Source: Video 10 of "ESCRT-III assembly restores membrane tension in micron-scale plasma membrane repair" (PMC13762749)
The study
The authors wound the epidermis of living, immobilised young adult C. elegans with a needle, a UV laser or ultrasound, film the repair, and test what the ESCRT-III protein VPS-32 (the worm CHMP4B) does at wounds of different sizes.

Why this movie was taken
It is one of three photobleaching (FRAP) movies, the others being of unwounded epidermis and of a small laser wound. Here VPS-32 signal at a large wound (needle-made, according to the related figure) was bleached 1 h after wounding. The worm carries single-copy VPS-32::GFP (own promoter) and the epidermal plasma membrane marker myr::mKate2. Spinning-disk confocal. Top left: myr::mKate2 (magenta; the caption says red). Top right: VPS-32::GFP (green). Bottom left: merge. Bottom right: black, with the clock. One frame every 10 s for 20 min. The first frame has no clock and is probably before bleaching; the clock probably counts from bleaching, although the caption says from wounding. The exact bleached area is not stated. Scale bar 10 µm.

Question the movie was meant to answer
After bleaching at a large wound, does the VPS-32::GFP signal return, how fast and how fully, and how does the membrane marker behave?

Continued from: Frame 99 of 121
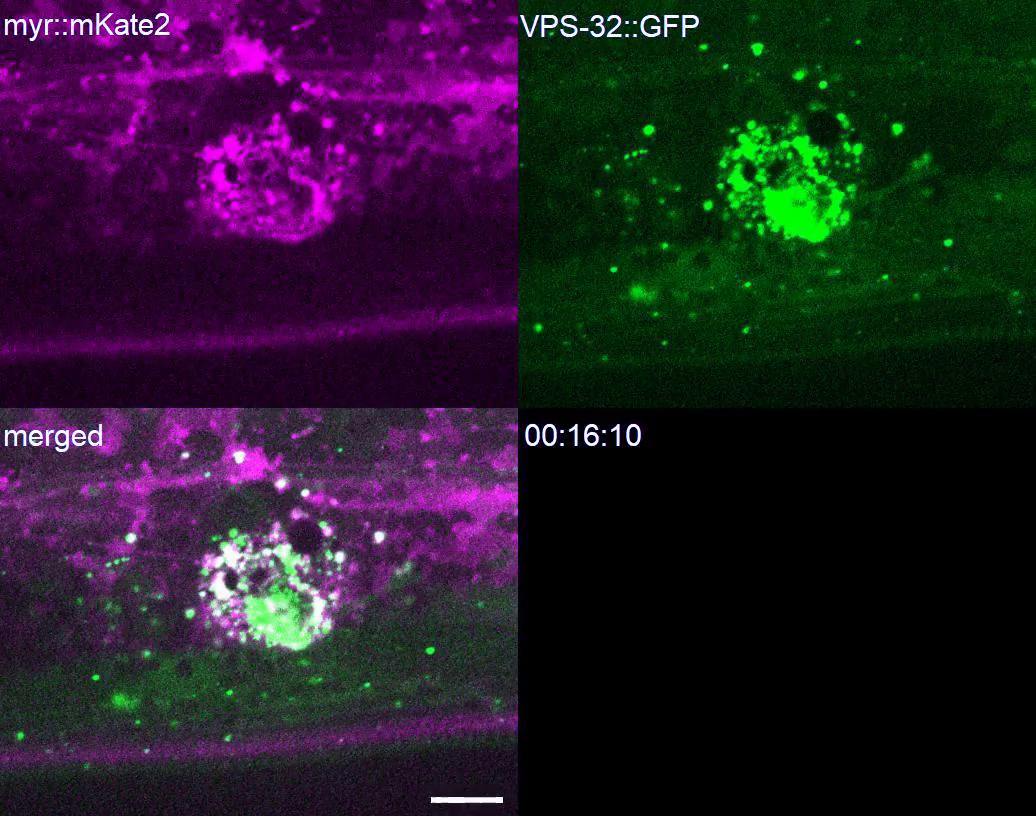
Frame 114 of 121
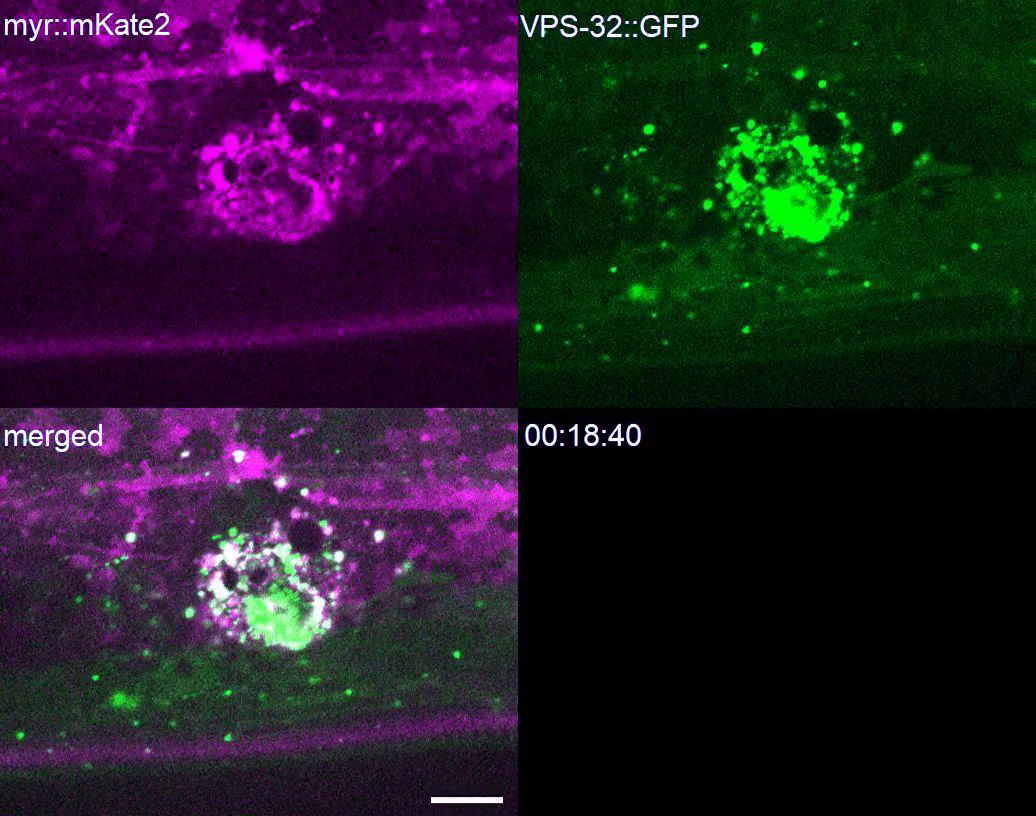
VPS-32 is still on its plateau at 18 min 40 s: the refilled clumps and the dense core keep their layout and approximate brightness, so these parts of the repair site hold their load without visible net gain. Myr::mKate2 stays at about half of its loss in the bleached area, and the curved band beside the core is unchanged.

The gap on the opposite flank goes on widening, to about 2–2.5 µm, and is now nearly empty of both markers beside its bright membrane-marked body. A second gap nearby, present throughout, changes little. Vesicle swelling, local membrane rearrangement or a slow focal shift could each explain the growing one. The VPS-32 streak beside the wound gains a second arm that lengthens steadily by about 4 µm away from the wound, faintly matched by membrane marker. This could be a thin process extending, or the edge of a tilted cell or tissue layer sweeping through focus. The diffuse patch farther out brightens again.

Small VPS-32 puncta outside the wound still move: one shifts about 4 µm away from it, partly in a step within half a minute, and another shifts about 2–3 µm. They are probably mobile endosomes, and neither reaches the wound, so the stable load does not visibly depend on their delivery.

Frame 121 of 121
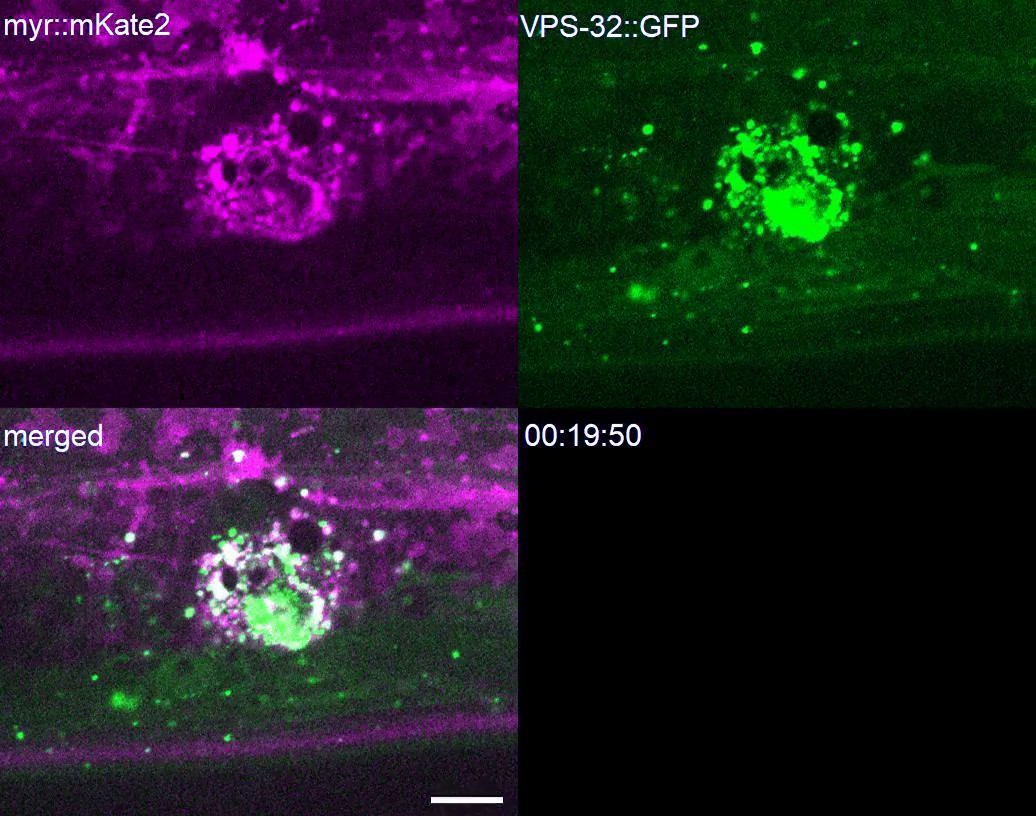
VPS-32 ends the movie on the same plateau: over the last 70 s the refilled clumps and dense core keep their layout and approximate brightness, and the larger puncta nearby stay put. The bleached area therefore refilled mostly within the first minute, peaked at about half of the lost signal by four minutes, and then held at its centre while its edges thinned slightly. Saturation of the original clump makes that fraction an upper estimate. The fast phase shows that VPS-32 can load from the cytosol, while the plateau could reflect balanced exchange or stable new filaments.

Myr::mKate2 ends near half of its own loss and largely overlaps the refilled clumps. It lagged in time rather than in final extent, so membrane at this site is renewed or mixed over about ten minutes instead of one.

The curved membrane band beside the core is unchanged, and the flank gap and the distal VPS-32 patch both persist. The streak beside the wound loses its slanted arm while its other arm lengthens by another 2–3 µm. One arm fading as the other advances fits a tilted structure crossing the focal plane, although growth of a thin process is not excluded.

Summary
The syncytial epidermis keeps a large VPS-32 assembly, about 20 µm across, at a needle wound roughly an hour old. ESCRT-III assemblies elsewhere exchange subunits continuously (yeast endosomes, PMC5665648), and this wound appears to draw on cytosolic VPS-32 in a similar way. After bleaching (0:00), VPS-32 reappeared in place by 10 s, was clear by 30 s, and formed a bright cluster by 70 s. It peaked near 3:40 at about half of the lost signal, then held at the centre of the bleached zone while its edges thinned slightly. The wound was not static around it: the unbleached core became more solid, mostly by 6 min, while clumps on the opposite flank thinned and a round gap opened there after about 8 min. Myr::mKate2 returned too, but slowly, reaching about half of its loss by 13–14 min and increasingly matching the refilled clumps. So VPS-32 first loads onto membrane already there, and marked membrane follows. Focal drift and fading probably contribute to some late changes. No puncta were seen joining the wound. Sealing itself was not visible.

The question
VPS-32 returns quickly and partly: frames 1 and 2 show the loss, about 45% is back by 70 s (frame 9), about 54% by 3:40 (frame 24), and about 45% remains at the end, or 58% counting only the zone's centre. The returning part has a half-time of roughly 15–20 s. These are display values from one animal, and the original clumps were saturated (the VPS-32 clump most), so true fractions are probably lower. Myr::mKate2 recovers about 16% by 70 s, a third by 6 min and half by 13:40 (frames 9, 39, 84), then levels off, so it lags in time more than in extent. In the sister movies, also one animal each, myr::mKate2 is half restored in about 30–40 s in unwounded epidermis and in about 100 s at a small wound. Membrane at the large wound therefore seems poorly connected to freely mixing plasma membrane. Phosphoinositide reporters at C. elegans wound edges also recover poorly after bleaching (PMC10176212). The movie cannot separate subunit exchange from new VPS-32 assembly.

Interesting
1. The core is rich in VPS-32 but relatively poor in myr::mKate2 from frame 1, and its VPS-32 fills in further while its membrane marker changes little. VPS-32 may coat membrane lacking this marker, or form dense assemblies. The mismatch is fairly certain, its cause is not. Correlative electron microscopy and a second membrane marker would test it.

2. A round compartment at the wound edge excludes both proteins. It is already present before bleaching, so it is not an unrecovered bleached spot. On the opposite flank, another gap opens progressively from about 8 min to about 2–2.5 µm. They could be vacuoles or macropinosomes made during repair; I am confident of the exclusion, unsure of identity and of whether the gap swells or enters focus. Lysosome or endosome markers, an external fluid dye and z-stacks would help.

3. A diffuse VPS-32 patch about 4 µm long, some 14 µm outside the wound and beyond the presumed nucleus, is faint at 7–9 min, distinct by 11 min and brightens steadily to the end, without membrane marker. It could be recruitment to a damaged organelle or nuclear membrane, or a structure drifting into focus. The rise is certain, its meaning is not; z-stacks with nuclear-envelope and lysosome markers, plus unwounded controls, would decide.

